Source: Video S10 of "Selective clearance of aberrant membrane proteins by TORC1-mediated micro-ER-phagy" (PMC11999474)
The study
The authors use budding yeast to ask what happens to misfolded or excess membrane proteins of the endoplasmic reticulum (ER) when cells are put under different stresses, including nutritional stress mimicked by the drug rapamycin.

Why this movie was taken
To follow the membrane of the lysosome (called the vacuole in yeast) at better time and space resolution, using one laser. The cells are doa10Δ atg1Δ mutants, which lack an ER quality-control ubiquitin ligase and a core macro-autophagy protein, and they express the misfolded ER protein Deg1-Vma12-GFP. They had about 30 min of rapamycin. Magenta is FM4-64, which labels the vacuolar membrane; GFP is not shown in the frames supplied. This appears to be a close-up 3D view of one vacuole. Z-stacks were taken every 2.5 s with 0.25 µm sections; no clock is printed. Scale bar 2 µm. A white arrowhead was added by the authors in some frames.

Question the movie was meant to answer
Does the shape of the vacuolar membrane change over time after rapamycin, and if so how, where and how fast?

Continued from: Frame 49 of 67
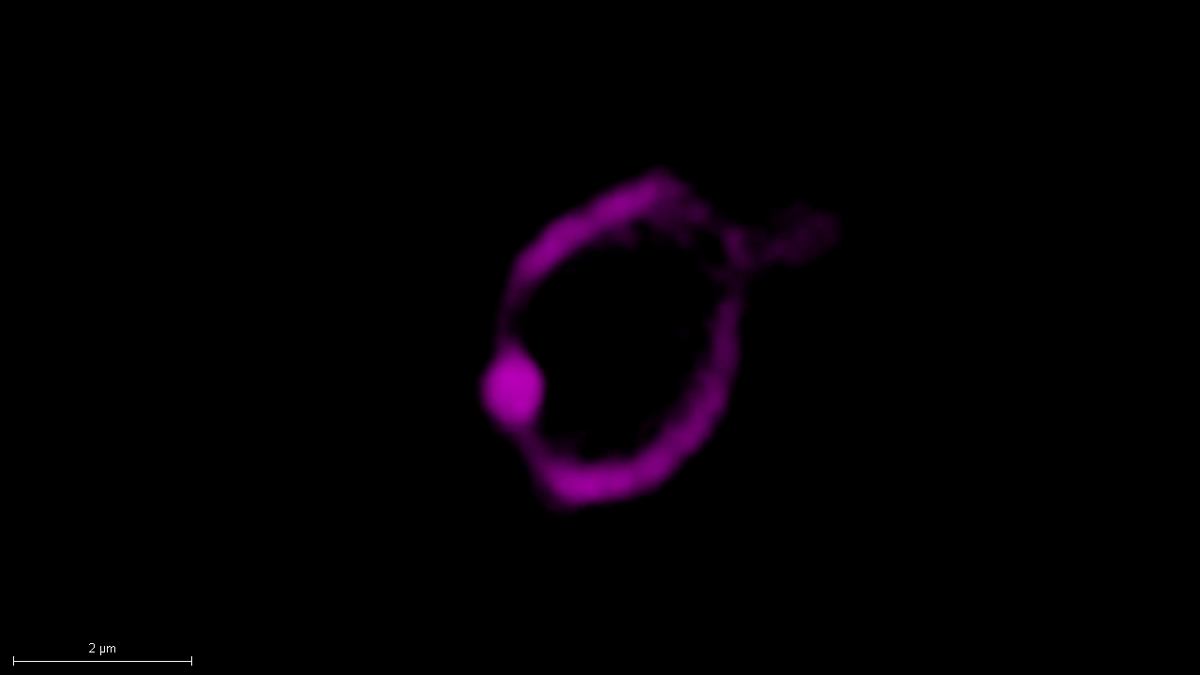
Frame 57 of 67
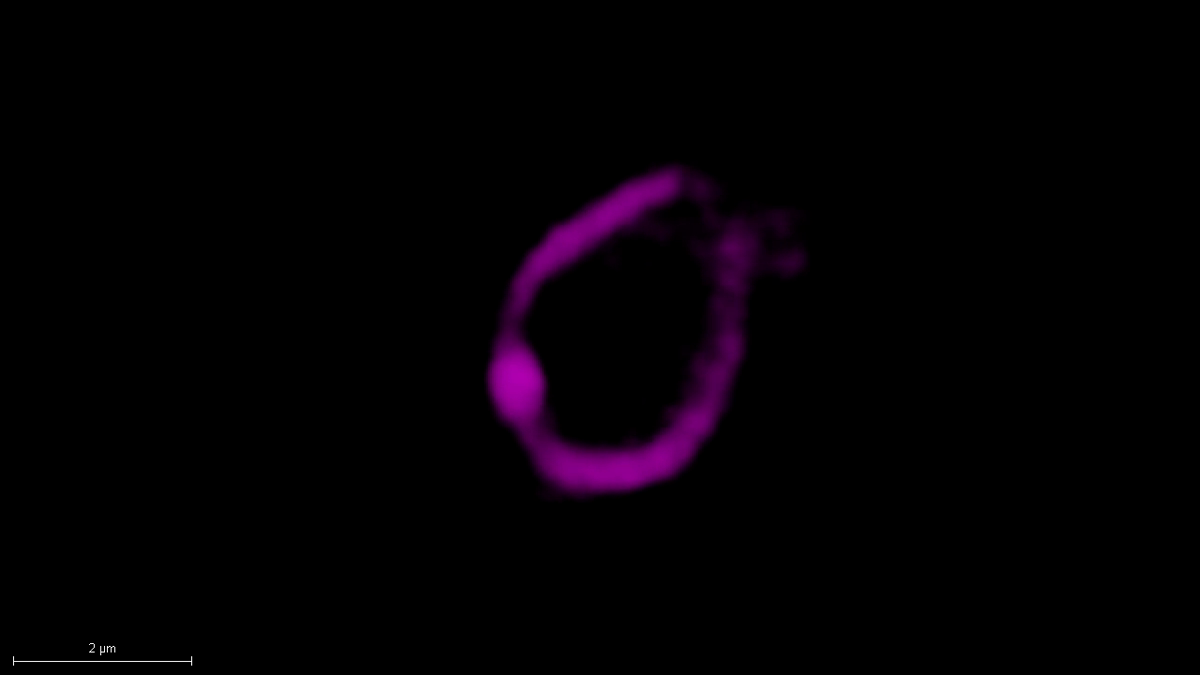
The vacuolar membrane holds its bright body at nearly the same place on the side wall, with no sign of progress toward uptake. Over about 7.5 s (probably three volumes), the body briefly points about 0.1 µm farther into the lumen, then returns to an oval lying along the wall, slightly narrower than before. This brief bulge is too small to count as renewed invagination, and the lack of further rounding weakens my frame 49 suggestion that membrane was bunching again. The wall still tapers into both ends of the body, as expected of a collapsed or end-on fold, but an attached endosome remains possible. No released vesicle is visible.

The lobe at the upper corner briefly resolves into a thin ring around a dark centre. This strengthens the case for a membrane-bound compartment, either joined to this vacuole or touching it, before its signal breaks up again. Meanwhile the vacuole's floor rounds slightly while its roof stays peaked, so the membrane is still flexible even though the fold seems stalled.

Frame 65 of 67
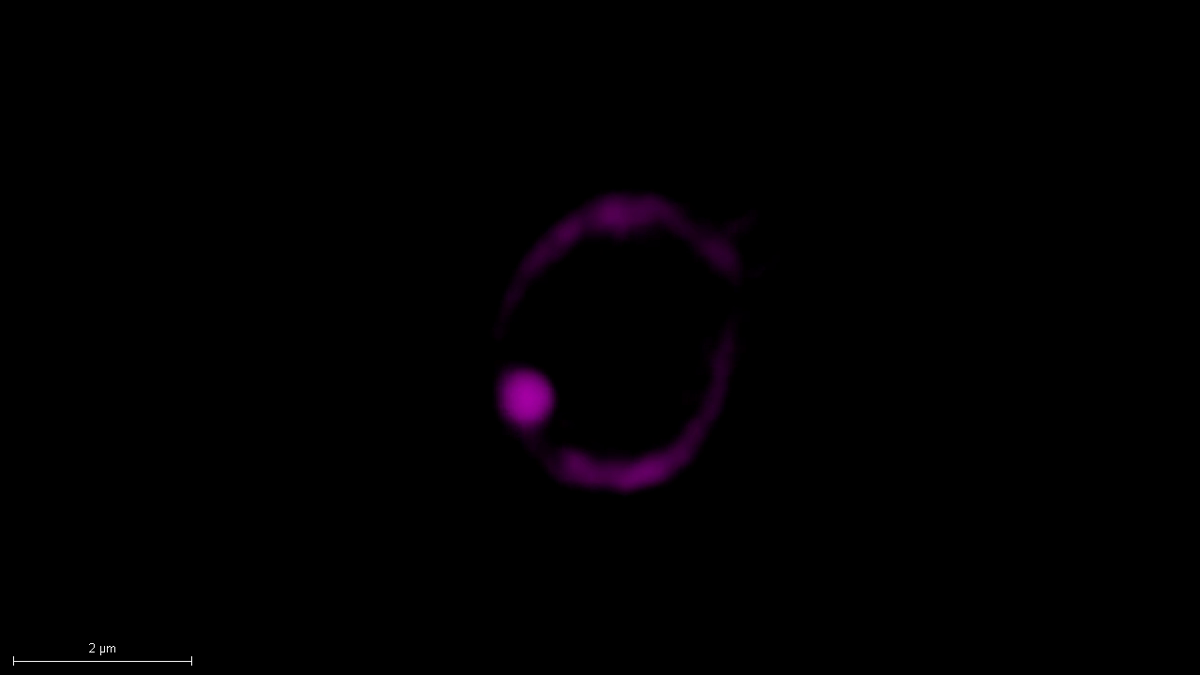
The vacuole's wall-bound body ends as a compact, round spot, but it has not clearly entered the lumen. Over about 7.5 s (probably three volumes), it first pushes a small point inward, then loses the point while still about a third longer than wide. It ends nearly circular and about 0.55 µm across. It slides about 0.2 µm along the wall in all. Most of the rounding comes in the last step, together with a sharp dimming of the whole rim. At frame 40 the body also looked short and compact in a dim volume and long again in the next, so a change in imaged depth or signal could explain much of it.

A dark gap now separates the body from the wall above, with only a faint strand below. A nearly pinched-off fold could look like this, but so could an attached endosome. Because the whole rim dims in the last step, the gap is not evidence of scission. The body's centre lies only about 0.1 µm inside the line of the wall, no farther in than before.

The body keeps most of its brightness while the rim loses more than half, which suggests densely gathered membrane. The vacuole's peaked roof also relaxes into an arc. The corner lobe again shows a ring joined to the vacuole before fading to faint prongs.

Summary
The yeast vacuole degrades material that reaches its lumen. Folding its membrane inward and cutting off the bud (microautophagy) is one route that could remain without Atg1. FM4-64 shows this membrane but not its cargo. The 67 frames hold 24 different volumes, so at 2.5 s each the movie spans about 57.5 s, beginning after about 30 min of rapamycin.

The vacuole starts with an inward knob that stands out farther from the rim by 5 s (about 0.3 to 0.5 µm). It becomes an elongated body without a visible link to the roof by 7.5–10 s. By 12.5 s the body appears joined to the side wall, and by 17.5 s it has swung upright on a probable stalk. It shortens at about 22.5 s and is a low bump by 30 s. From about 32 to 50 s it lies along the wall, alternately compact and elongated. At 57.5 s it is a round spot roughly 0.55 µm across, still at the wall.

Meanwhile the vacuole shifts between angular and rounded outlines, as slack membrane would, and its opposite wall briefly buckles inward at 25–27.5 s. No vesicle is clearly released.

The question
The movie answers the question partly. It clearly shows the vacuolar membrane changing shape after rapamycin, mainly at the roof and one side wall, within 2.5–10 s. Frames 1 and 7 show the inward knob, frames 15–26 the probable stalked infolding, frames 35–43 its merging with the wall, and frames 49–65 a body that persists there. Frames 29 and 32 show a shallow kink of about 0.2 µm in the opposite wall that is nearly gone by frame 35.

Completed uptake is not shown: frame 65 could be a nearly pinched-off fold, a vesicle held at the wall or an attached endosome. Signal and depth changes limit the reading of gaps. With one vacuole, no untreated control and no GFP, the movie cannot show that rapamycin caused the folding or that Vma12 was carried in.

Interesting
1. The wall-bound body stays bright while the rim dims, most strikingly in frame 65, where the roof and floor lose about half their peak signal and the body about a tenth. It may hold several membrane layers, or be an endosome richer in dye. I am confident of the contrast, not the cause. Its round, detached look there is less secure, because it also looked short in the dim frame 40 and long again at frame 43. Vph1-GFP with an endosomal marker, plus correlative electron tomography, would separate these.

2. The fold's base moves back and forth along the side wall. It shifts about 0.8 µm toward the roof between frames 21 and 29, then returns. Between frames 35 and 65 (about 27.5 s) the body slides about 0.65 µm away from the roof, most of it by frame 46. The corner lobe's junction stays nearly in place, which argues against whole-vacuole rotation. The base may be mobile in a fluid membrane. Confidence is moderate; a second fixed mark on the membrane would test it. Other work found that ESCRT mutants block microautophagic loss of vacuolar membrane proteins after TORC1 inactivation [PMC7542719], so imaging Snf7 or Vps4, and deleting *VPS4*, would test whether ESCRT proteins act here.

3. A lobe at the upper corner intermittently resolves as a ring joined to or touching the vacuole, and in frame 39 both the roof and the opposite wall run into it. It could be a vacuolar lobe or a neighbouring vacuole before fusion or after fission. Confidence is low to moderate. Photobleaching a lumenal fluorescent protein in the lobe would show whether the lumens connect.

